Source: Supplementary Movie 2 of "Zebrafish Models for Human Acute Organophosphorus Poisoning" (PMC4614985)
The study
The authors expose zebrafish larvae to different concentrations of chlorpyrifos-oxon, an organophosphorus compound that inhibits acetylcholinesterase, to build models of mild, moderate and severe poisoning (grades 1, 2 and 3). They then examine the body form, behaviour, tissues and gene expression of each grade.

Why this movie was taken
It is part of the description of behaviour in the moderate class (grade 2). It shows one wild-type larva after 24 h in water containing 0.75 µM chlorpyrifos-oxon (the supplement prints "0.75 M", apparently a lost micro sign). In this study larvae were generally exposed from 7 to 8 days post fertilization. Single panel, colour transmitted-light view of the whole animal, with no fluorescent marker; dark areas are not a reporter signal. No touch or light stimulus is stated for this movie. The clock at bottom right runs from 0.77 to 29.95; its unit is not printed but is probably seconds. No scale bar is visible.

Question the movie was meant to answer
What movements, if any, does a larva exposed to this concentration make, which parts of the body move, and does the animal change position?

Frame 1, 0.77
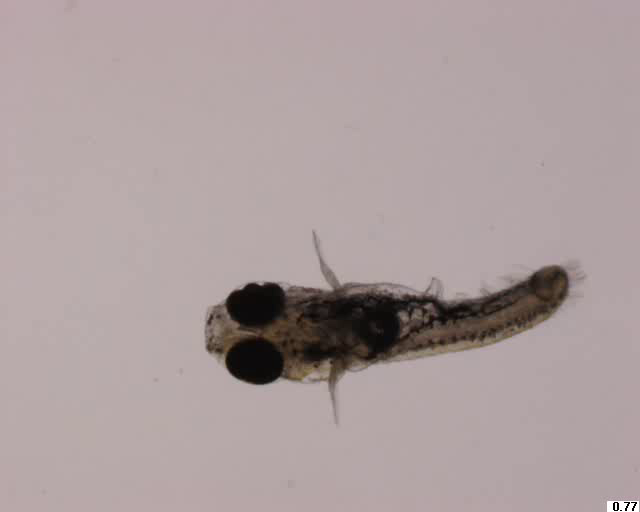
The system is the larva's motor circuit: hindbrain and spinal neurons drive motor neurons, which release acetylcholine onto nicotinic receptors of the axial and fin muscles. Normally acetylcholinesterase in the synaptic cleft destroys the transmitter within milliseconds, so each muscle twitch ends cleanly, left and right trunk muscles can alternate, and the pectoral fins can beat or fold back. Chlorpyrifos-oxon blocks that enzyme by phosphorylating its active-site serine. In other work, the lingering acetylcholine causes twitching and sustained contraction, then weakness or paralysis as receptors desensitise and muscle fibres stay depolarised. Central cholinergic synapses are affected too. The movie tests what movement this leaves after 24 h.

The larva is intact, but its posture is abnormal. Both pectoral fins stand out nearly at right angles to the trunk, and the tail is bent to one side, with its end apparently curled out of the image plane, since the fin rays fan around a blunt, rounded tip. Sustained contraction of the axial muscle probably holds this bend, though a fixed deformity or a brief movement could look the same. The dark patches are melanin in the eyes and in melanophores, including those around the swim bladder. One frame cannot show whether the heart, fins or tail are moving.

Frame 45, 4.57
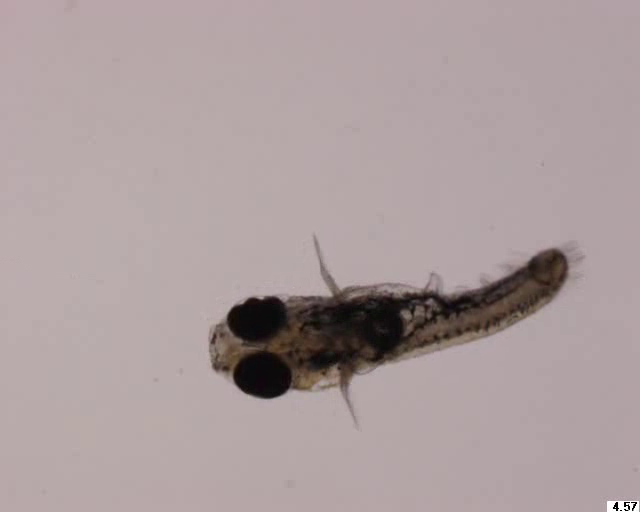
The larva can still drive its pectoral fins, but the trunk does not produce a swimming stroke. The fin motor circuit fires two bouts, beginning at about clock 1.61 and 3.39. In each, both fins go from standing out to unresolvable within one frame, remain a blur angled toward the head for about 0.4 units, and reappear headward. They then swing slowly tailward together, by roughly 30-35°, until the next bout. Fin motor neurons and their junctions therefore still transmit strongly. A blur this long probably hides several beats rather than one stroke: in healthy larvae fins beat at about 30 Hz, and fin-only bouts are uncommon but increase when oxygen is low (PMC4097112). Whether left and right alternate within a bout cannot be resolved here.

Each bout moves the body tailward by about 1% of its length. The snout outline also changes slightly during the bouts, probably because the jaw moves.

The axial muscles hold the tail bend and curled tip throughout, which argues against the brief movement considered earlier but cannot separate sustained contraction from fixed deformity. The whole body turns slowly, by 6-7°, almost entirely between the bouts, so slow water drift or drag on the returning fins is likelier than the bouts themselves to turn it.

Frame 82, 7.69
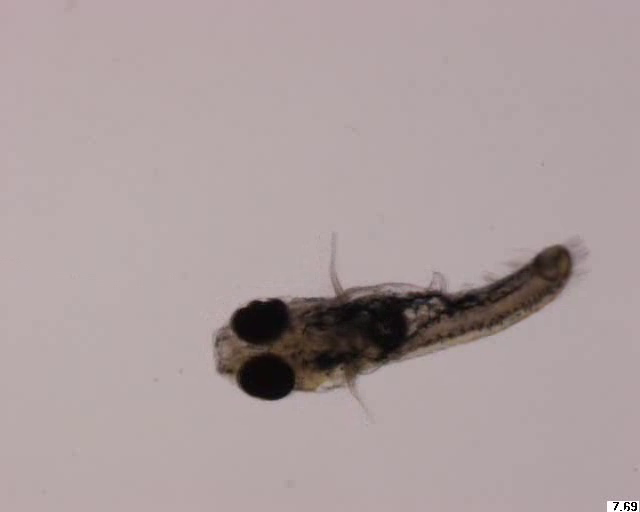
The fin motor circuit fires a third bout, after which the fins return slowly. At clock 5.07 both pectoral fins are moving too fast to resolve, and one leaves a blur swept headward almost against the flank; the blur lasts about 0.4 units. By 5.58 the fins are visible again and point headward, and over the next two units both swing gradually tailward together, fastest at first. The gap since the second bout is about 1.7 units, close to the 1.8 units between the first two. At 7.69 the fins fade again, so another movement may be starting.

The fast phase probably reflects repeated motor neuron discharge to both fins. The slow return could be lingering acetylcholine prolonging abductor muscle tension, or passive elastic recoil; the movie cannot separate these. The snout bulges and its pigment spots shift while the fins blur, probably a jaw movement made with the bout.

The axial muscles do not join in: the tail keeps its bend and curl. The body shifts tailward by 1-1.5% of its length during the bout, then nearly stops. That timing favours fin thrust over steady drift for this shift.

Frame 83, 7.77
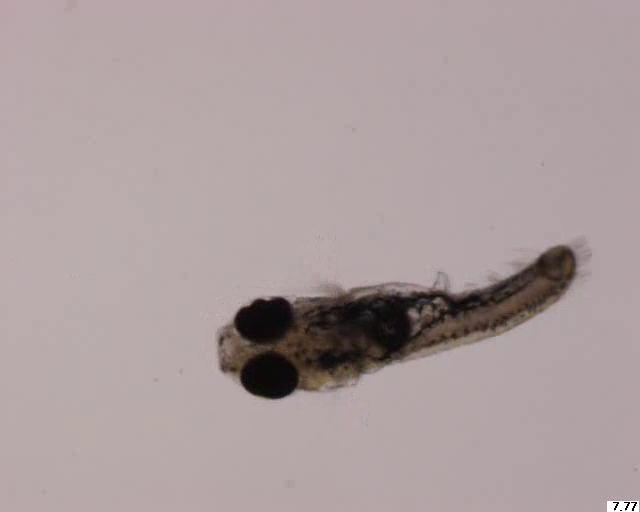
The fin motor circuit fires its fourth bout, about 2.7 clock units after the one at 5.07 and so after a longer rest than the earlier 1.7-1.8 units. Within 0.08 units both pectoral fins, already faint at 7.69, become too fast to resolve. On one side only a blurred base remains, angled toward the head close to the flank; the other fin's direction cannot be read. An onset this abrupt needs active contraction, so the fin junctions can still transmit strongly after a pause. The trigger is probably spontaneous hindbrain or spinal activity, perhaps made more excitable by excess acetylcholine or by a respiratory drive, but the movie cannot show its source.

The whole body jumps tailward by about 1% of its length in the same instant, as expected if the fins push water forward. Together with the earlier bouts, this strengthens fin thrust over drift as the cause of these backward shifts. The axial muscles again add no stroke: the trunk moves as one piece, and its bend and curled tip are essentially unchanged.

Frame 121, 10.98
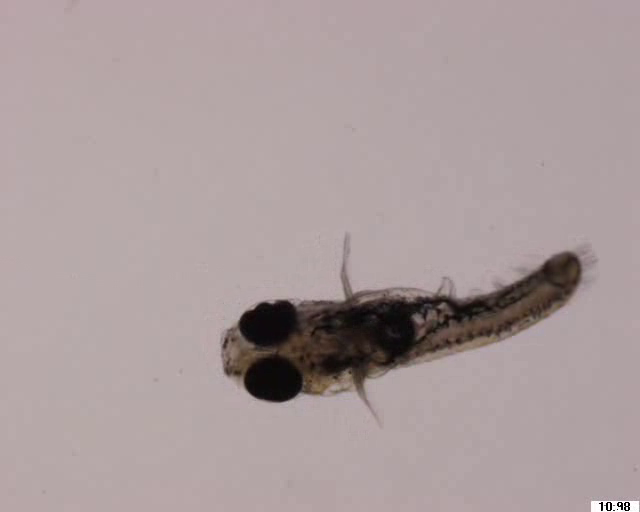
The fin motor circuit fires a doublet before it falls quiet. The fins reappear headward by clock 8.03, about 0.25 units after the bout began, and start to drift tailward. At 8.28 they fade and blur again, and they stay blurred to about 8.6, so the drive restarts before the fins have recovered. From 8.7 both fins are sharp and swing tailward together by roughly 40-45°, fastest in the first unit and still slowing at 10.98. They end extended rather than folded, so the adductors do not close them fully. Lingering acetylcholine, weak continued firing or damped elastic recoil could each give this slow return.

The second part of the doublet moves the body a further 1% or so of its length tailward; afterward the larva stays almost still, so the slow return gives no measurable propulsion. The snout again changes shape while the fins beat and steadies afterward, consistent with jaw movement tied to the bouts. No further bout follows for the rest of the interval, a longer rest than before, so firing is not regular. The axial muscles make no swimming stroke, and the bend persists.

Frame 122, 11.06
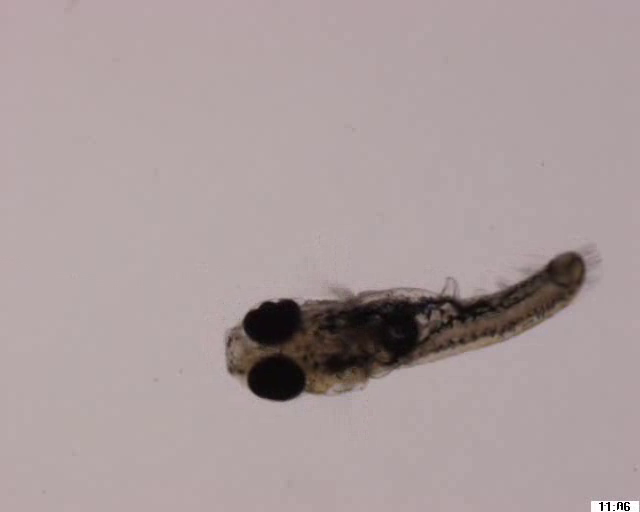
The fin motor circuit fires its fifth bout, about 3.3 clock units after the fourth began. Within 0.08 units both pectoral fins go from sharp and extended to too fast to resolve. A blurred base angled toward the head remains on one side, and the other fin cannot be followed. The gaps between bout onsets have now been about 1.8, 1.7, 2.7 and 3.3 units, so the drive is intermittent rather than clock-like, and this is its longest rest so far. The source of the drive stays hidden.

The body again jumps tailward by about 1% of its length, similar to the earlier bouts, so fin thrust shows no obvious weakening and the fin junctions probably recover between bouts. The axial muscles still add no stroke: head, trunk and bent tail shift together, with the curl unchanged. Fin and trunk motor output thus remain clearly dissociated, but the movie cannot say whether trunk motor neurons are silent or their muscles unable to respond.

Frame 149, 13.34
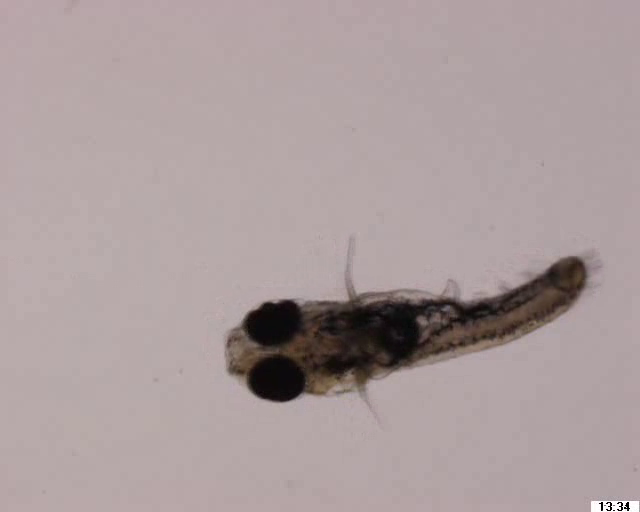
The fin muscles relax slowly after the fifth bout. The fins stay blurred until about clock 11.40, are sharp and headward by 11.48, and over the rest of the interval swing tailward together, by about 30° on one side and 45° on the other, fastest early and still slowing at 13.25. If the clock is in seconds, this return takes over a second, whereas healthy larval fins beat at about 30 Hz (PMC4097112). Slowly fading contraction, from lingering acetylcholine or continued weak firing, therefore remains plausible alongside damped elastic recoil.

The tail bend deepens by about 3° during the bout and then eases over the following unit. Weak axial tension or a small body roll could do this; it is far too small to be a swimming stroke. The snout also changes shape while the fins beat, probably from jaw movement.

At 13.34 both fins fade at nearly unchanged angles and the body slips tailward by about 0.5% of its length, probably the first sign of another bout. Until then the larva stays almost in place, so fin relaxation yields no useful propulsion.

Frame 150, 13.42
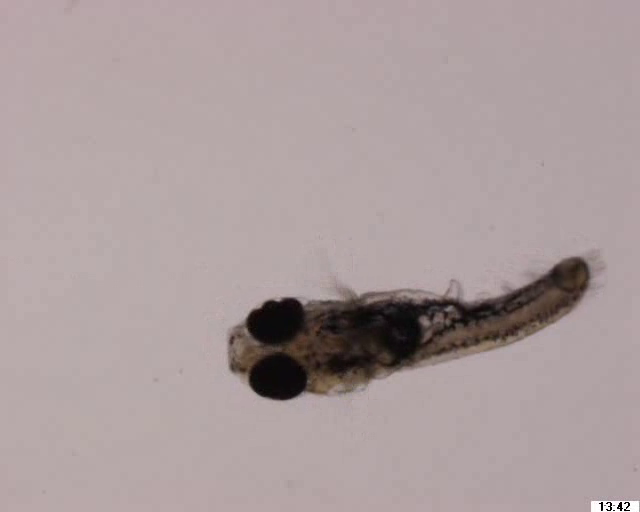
The fin motor circuit fires its sixth bout, about 2.4 clock units after the fifth. Between 13.34 and 13.42 both pectoral fins go from faint but extended to too fast to resolve: one leaves a blurred base angled toward the head, and the other disappears against the background. The fading at 13.34 was therefore the first sign of this bout. With gaps now ranging from about 1.7 to 3.3 units, an irregular central drive fits, perhaps made more excitable by excess acetylcholine, though its source remains unseen.

The body shifts tailward by about 0.5% of its length here, continuing the similar slip at 13.34, so the two together match the earlier bouts. A shorter rest does not obviously weaken the stroke, and the fin junctions are probably not deeply desensitised, at least at this firing rate. The axial muscles still add no visible stroke: head, trunk and bent tail move together, and the curl is unchanged.

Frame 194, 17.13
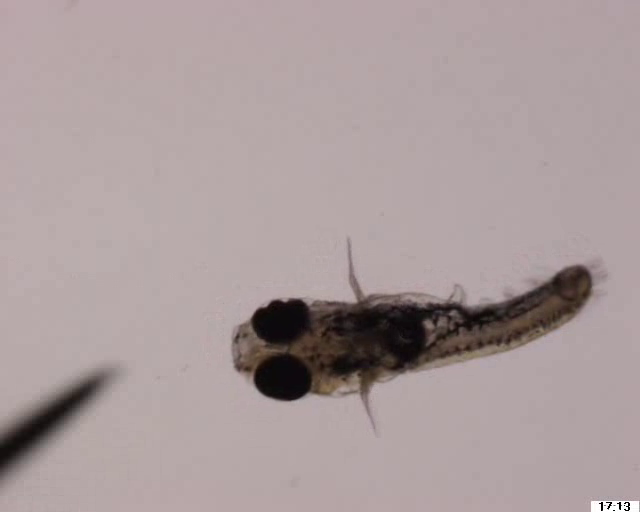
The fin motor circuit completes the sixth bout as a doublet and then fires a seventh. The fins blur until about clock 13.75, reappear headward at 13.84-13.93, blur again at 14.01-14.10, and then drift tailward until 15.54. From 15.62-15.70 they blur headward once more until about 16.2, and they are drifting back toward the tail by 17.13. The gap between onsets is about 2.3 units, so the fin junctions probably keep enough responsive acetylcholine receptors for this pace. The snout changes shape through both bouts, again suggesting jaw movement. The trunk adds no swimming stroke, though the tail bend deepens by about 3° with each bout and then eases.

Since the start, seven bouts have carried the head about 7% of body length backward in small steps: a slow backward creep rather than swimming.

A dark, out-of-focus tapered object, probably a handheld probe, first enters at 16.71 and by 17.13 points at the snout without visibly touching it. All seven bouts began before it appeared, which fits spontaneous drive. At 16.96 the whole body jerks about 1% of its length and springs back within a frame or two, head more than tail and without fin blur, probably because the probe disturbs the water. No escape bend follows.

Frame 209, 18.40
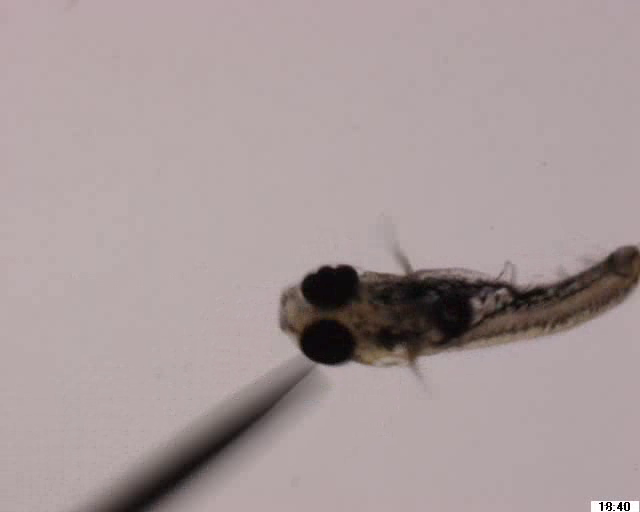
The larva meets a direct touch to the head, yet its trunk circuit gives no visible escape. The probe hovers near the snout, overlaps its edge at clock 17.98 and reaches the skin in front of one eye by 18.23, while the fins stay extended and the body almost still. By 18.40 the whole larva has shifted about 15% of its length, parallel to the probe, with only a few degrees of turn and the same bent tail. The probe probably pushed it.

In healthy larvae, head touch excites trigeminal neurons, which drive Mauthner and related hindbrain cells to produce a fast C-bend. Failure here could lie in sensation, central relay or axial muscle that cannot respond; a bend lasting tens of milliseconds could also fall between frames, but the direction of the shift argues against it.

Both fins blur at 18.40, one slightly headward and the other tailward. This unmatched posture suggests water drag, though a touch-evoked fin response remains possible.

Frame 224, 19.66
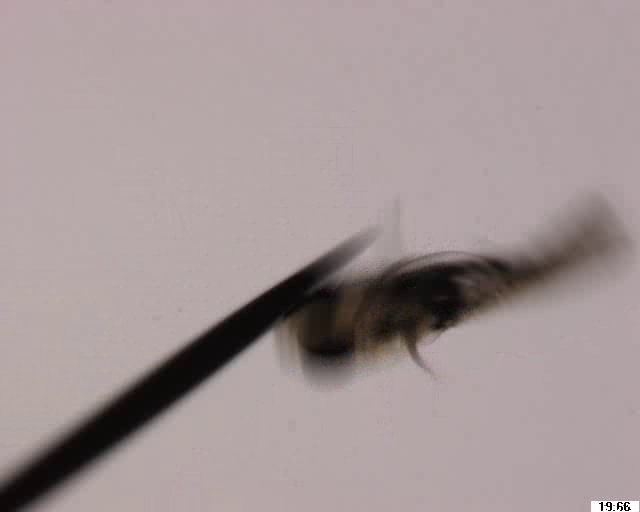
The larva stays motionless after the first push, and its next large movement is probably imposed by the probe. By clock 18.57 both pectoral fins are sharp and extended again, and body position, tail bend and curl barely change through 19.41. In healthy larvae swimming follows the escape bend, so this stillness strengthens the case that the trunk circuit did not respond. The quick settling of the fins, without the slow return seen after bursts, supports water drag at 18.40. Touch apparently triggers no new fin burst.

The probe crosses over the head by 19.24 without moving it, so contact is uncertain. At 19.66 the head and tail blur most as they shift to opposite sides, while the mid-trunk moves less. A C-bend should carry head and tail toward the same side; this pattern fits a stiff body being turned, perhaps with some roll. One fin curves as if dragged. The blur hides the tail's shape, so a brief axial contraction contributing to the turn cannot be excluded.

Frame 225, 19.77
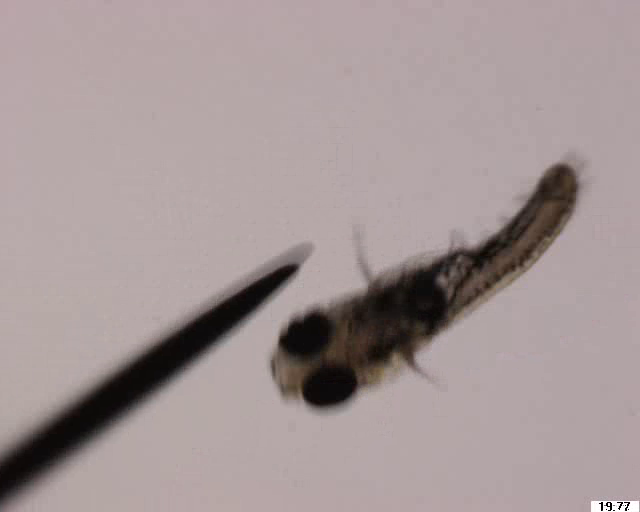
The larva's trunk comes out of the turn with its resting shape, so the movement was probably imposed rather than an escape. By 19.77 the whole animal is sharp again, and the head-to-tail line has swung roughly 15° further the same way, with the head and tail moving to opposite sides. The tail keeps its bend and curled tip. A limp tail would probably trail and straighten in the water, so either sustained axial contraction or a fixed deformity still fits. Both eyes show clearly side by side, so any roll did not last.

The probe tip is now clear of the head, so it may have swept the head aside and withdrawn. An active turn away from it remains possible, because a brief contraction could have been hidden in the blur at 19.66. No swimming stroke is visible yet. Both pectoral fins stand out again, slightly tailward and at similar angles, rather than pointing headward as after a burst, which supports drag as the cause of the curved fin.

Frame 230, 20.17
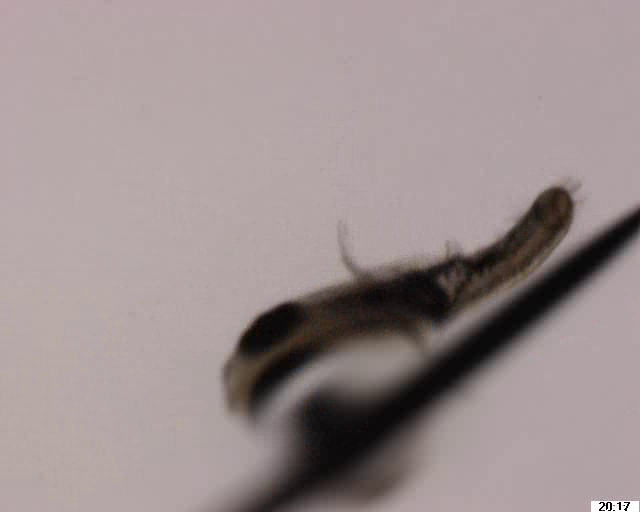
The larva still mounts no recognisable escape as the probe withdraws and then returns beside the head. From clock 19.83 to 20.08 both pectoral fins stay extended without a new burst. The whole body shifts by a few percent of its length and largely back, probably carried by water the probe disturbs. The tail looks straighter at 19.83-19.92, then bent again by 20.08, with its curled tip retained. This slightly weakens my description of a fixed shape: the tail may flex a little, passively or by weak axial contraction, although a change in body tilt could look the same.

At 20.17 the head and trunk seem to arch around the probe, but this is not good evidence for a C-bend, because the eyes and head look stretched while the tail and far fin barely move, as expected if the probe distorts the water surface. Real head displacement may be mixed in, and contact is uncertain.

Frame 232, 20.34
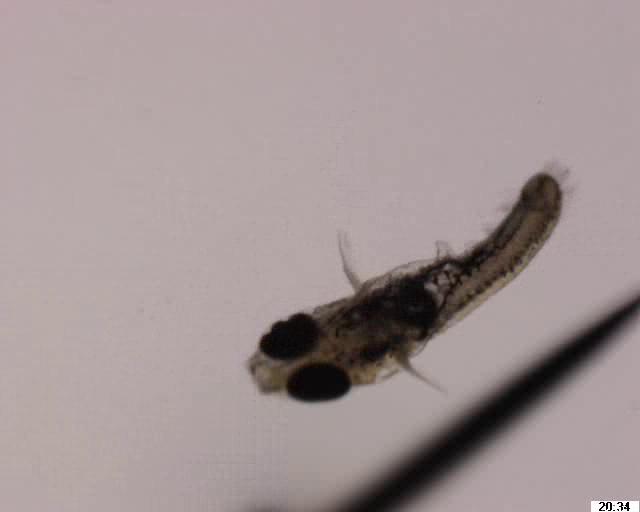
The larva again shows no recognisable escape, and its trunk muscles appear to have done little while the probe lay alongside. At 20.25 the apparent arch extends further along the trunk beside the probe. By 20.34, with the probe clear of the body, the head regains its normal outline with both eyes side by side, and the tail keeps its bend and curl. This supports the earlier reading of surface distortion rather than a C-bend. An escape would normally also carry the larva away, yet it stays within a few percent of its length of its former position, a shift that moving water could explain. A small, brief contraction could still have been masked.

Both pectoral fins end sharp and extended, not headward. No clear fin bout has appeared since the seventh, which ran from about 15.7 to 16.2, and the 4.6 units since its onset exceed every earlier gap. Touch may be suppressing the spontaneous drive, or the fin junctions may be tiring, but the blurred moments at 18.40 and 19.66 could have hidden a bout.

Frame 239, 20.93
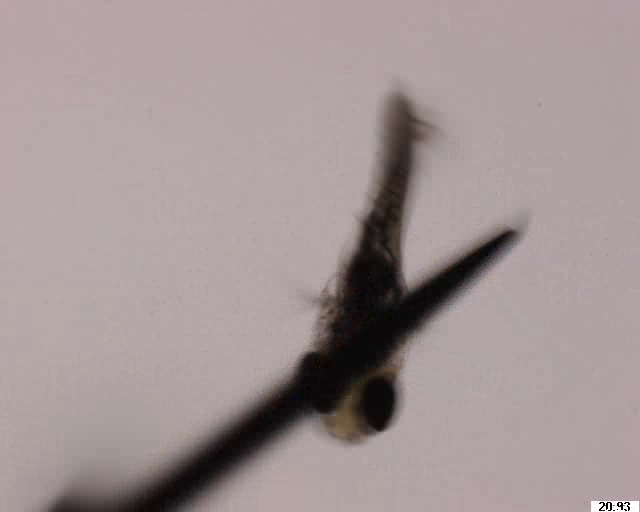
The larva's body is swung around as the probe presses along its flank, and the trunk circuit still gives no clear escape. The probe first overlaps one pectoral fin, then lies over the trunk by clock 20.76. The tail moves first: at 20.76 it swings away from the shaft, deepening its bend from roughly 15° to nearly 30° while the head hardly shifts. At 20.84 the trunk begins to follow, and by 20.93 the head-to-tail line has turned about 45-50° in all. In a C-bend head and tail should curl toward the same side; here the tail leads and the head then swings the opposite way, which fits a push by the probe better. But the probe barely shifts within the image during the fastest phase, so an unseen push in depth or a brief axial contraction, especially during the first tail swing, could contribute.

The tail then looks almost straight, with its blunt end blurred. Deepening and straightening within about 0.2 units show that the tail is not rigidly fixed, although body roll could exaggerate both changes. This weakens my 19.77 argument for a shape that resists drag.

The visible fin blurs and points headward at 20.84, possibly a touch-evoked fin stroke, but displaced water could also sweep it.

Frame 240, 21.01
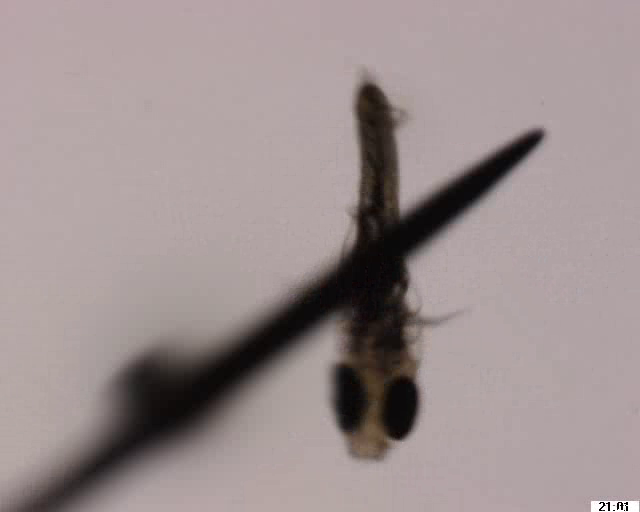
The larva's body stops turning within about 0.08 clock units, and its axial muscles follow with no visible swimming stroke. Head and tail again move to opposite sides, swinging the body axis only about 8-10° while the probe slides from the head to the mid-trunk. Trunk and tail are now sharp, with no C-shaped curve. This fits a body turned by the probe and damped by water, although a very brief contraction during the fast phase remains possible.

The blunt tail tip and its fin fringe are visible again, so their apparent loss at 20.93 was probably blur or roll. The tail nevertheless remains much straighter than at rest. It may therefore be flexible rather than rigidly deformed, but a change in tilt, or stretching by the disturbed water surface, which the elongated eyes and snout suggest, could add to this.

One pectoral fin is sharp, extended and slightly tailward, so it shows no post-burst headward posture; the probe probably hides the other.

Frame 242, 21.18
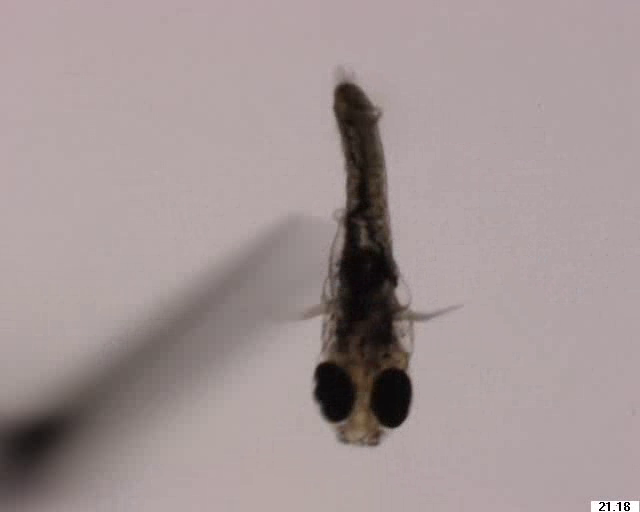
The larva is freed from the probe and stays where it was left, with neither an escape bend nor a swimming stroke. The probe lifts away from the trunk in the last instant before 21.18. Head and tail both end a few percent of body length toward it, as retreating water could pull them.

The eyes become rounder and the snout shorter at once, which strengthens the surface-distortion explanation for the stretched head at 21.01. The tail leans slightly more to one side and keeps its curled tip, so part of its apparent straightening was probably optical. This small return of the bend began before the probe left, so slow elastic recovery or weak axial tension remains possible. It is too slight to be a C-bend.

Both pectoral fins are now visible and extended, one slightly headward and the other slightly tailward. That mismatch fits water drag better than the paired headward sweep of a motor burst.

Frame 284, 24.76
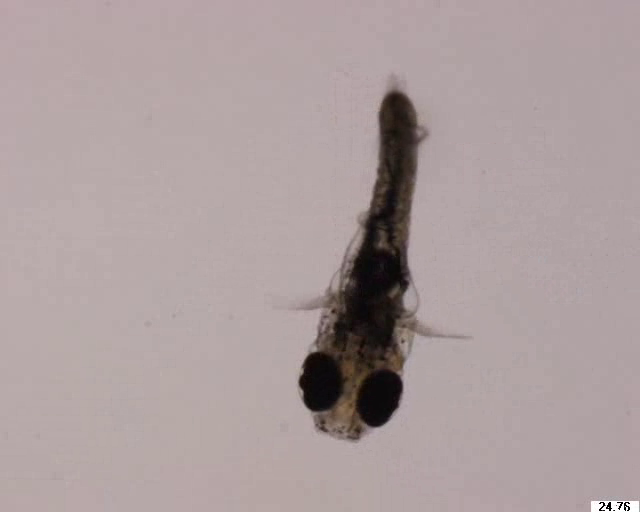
The fin motor circuit becomes active again after the touches, while the trunk shows no escape or swimming stroke. As the probe withdraws, both pectoral fins blur headward for a single frame at 21.35 and again at about 21.8; water moved by the probe could contribute to these. With the probe long gone, they stroke once more, briefly, at 22.62-22.71. At about 24.2 they fire a full bout: both fins blur headward for about 0.4 units, and they are still slightly headward at 24.76. The first strokes last one to three frames, whereas this bout is as long as those before touch. Touch may thus have shortened the fin output for a few units, but it did not abolish the drive or exhaust the fin junctions. The snout again changes shape with the strokes at 22.6 and 24.2, consistent with jaw movement.

The bout at 24.2 shifts the body tailward by 1-1.5% of its length. The larva also turns about 10° in place, mostly after 22.6 and largely between strokes, so slow drift or uneven fin drag is likelier than the strokes to turn it. The tail bend eases by about 5° over the interval, apart from brief deepening with the strokes, and the blunt tip stays curled. The axial muscles make no alternating bends; this slow straightening could be relaxation or a gradual body roll.

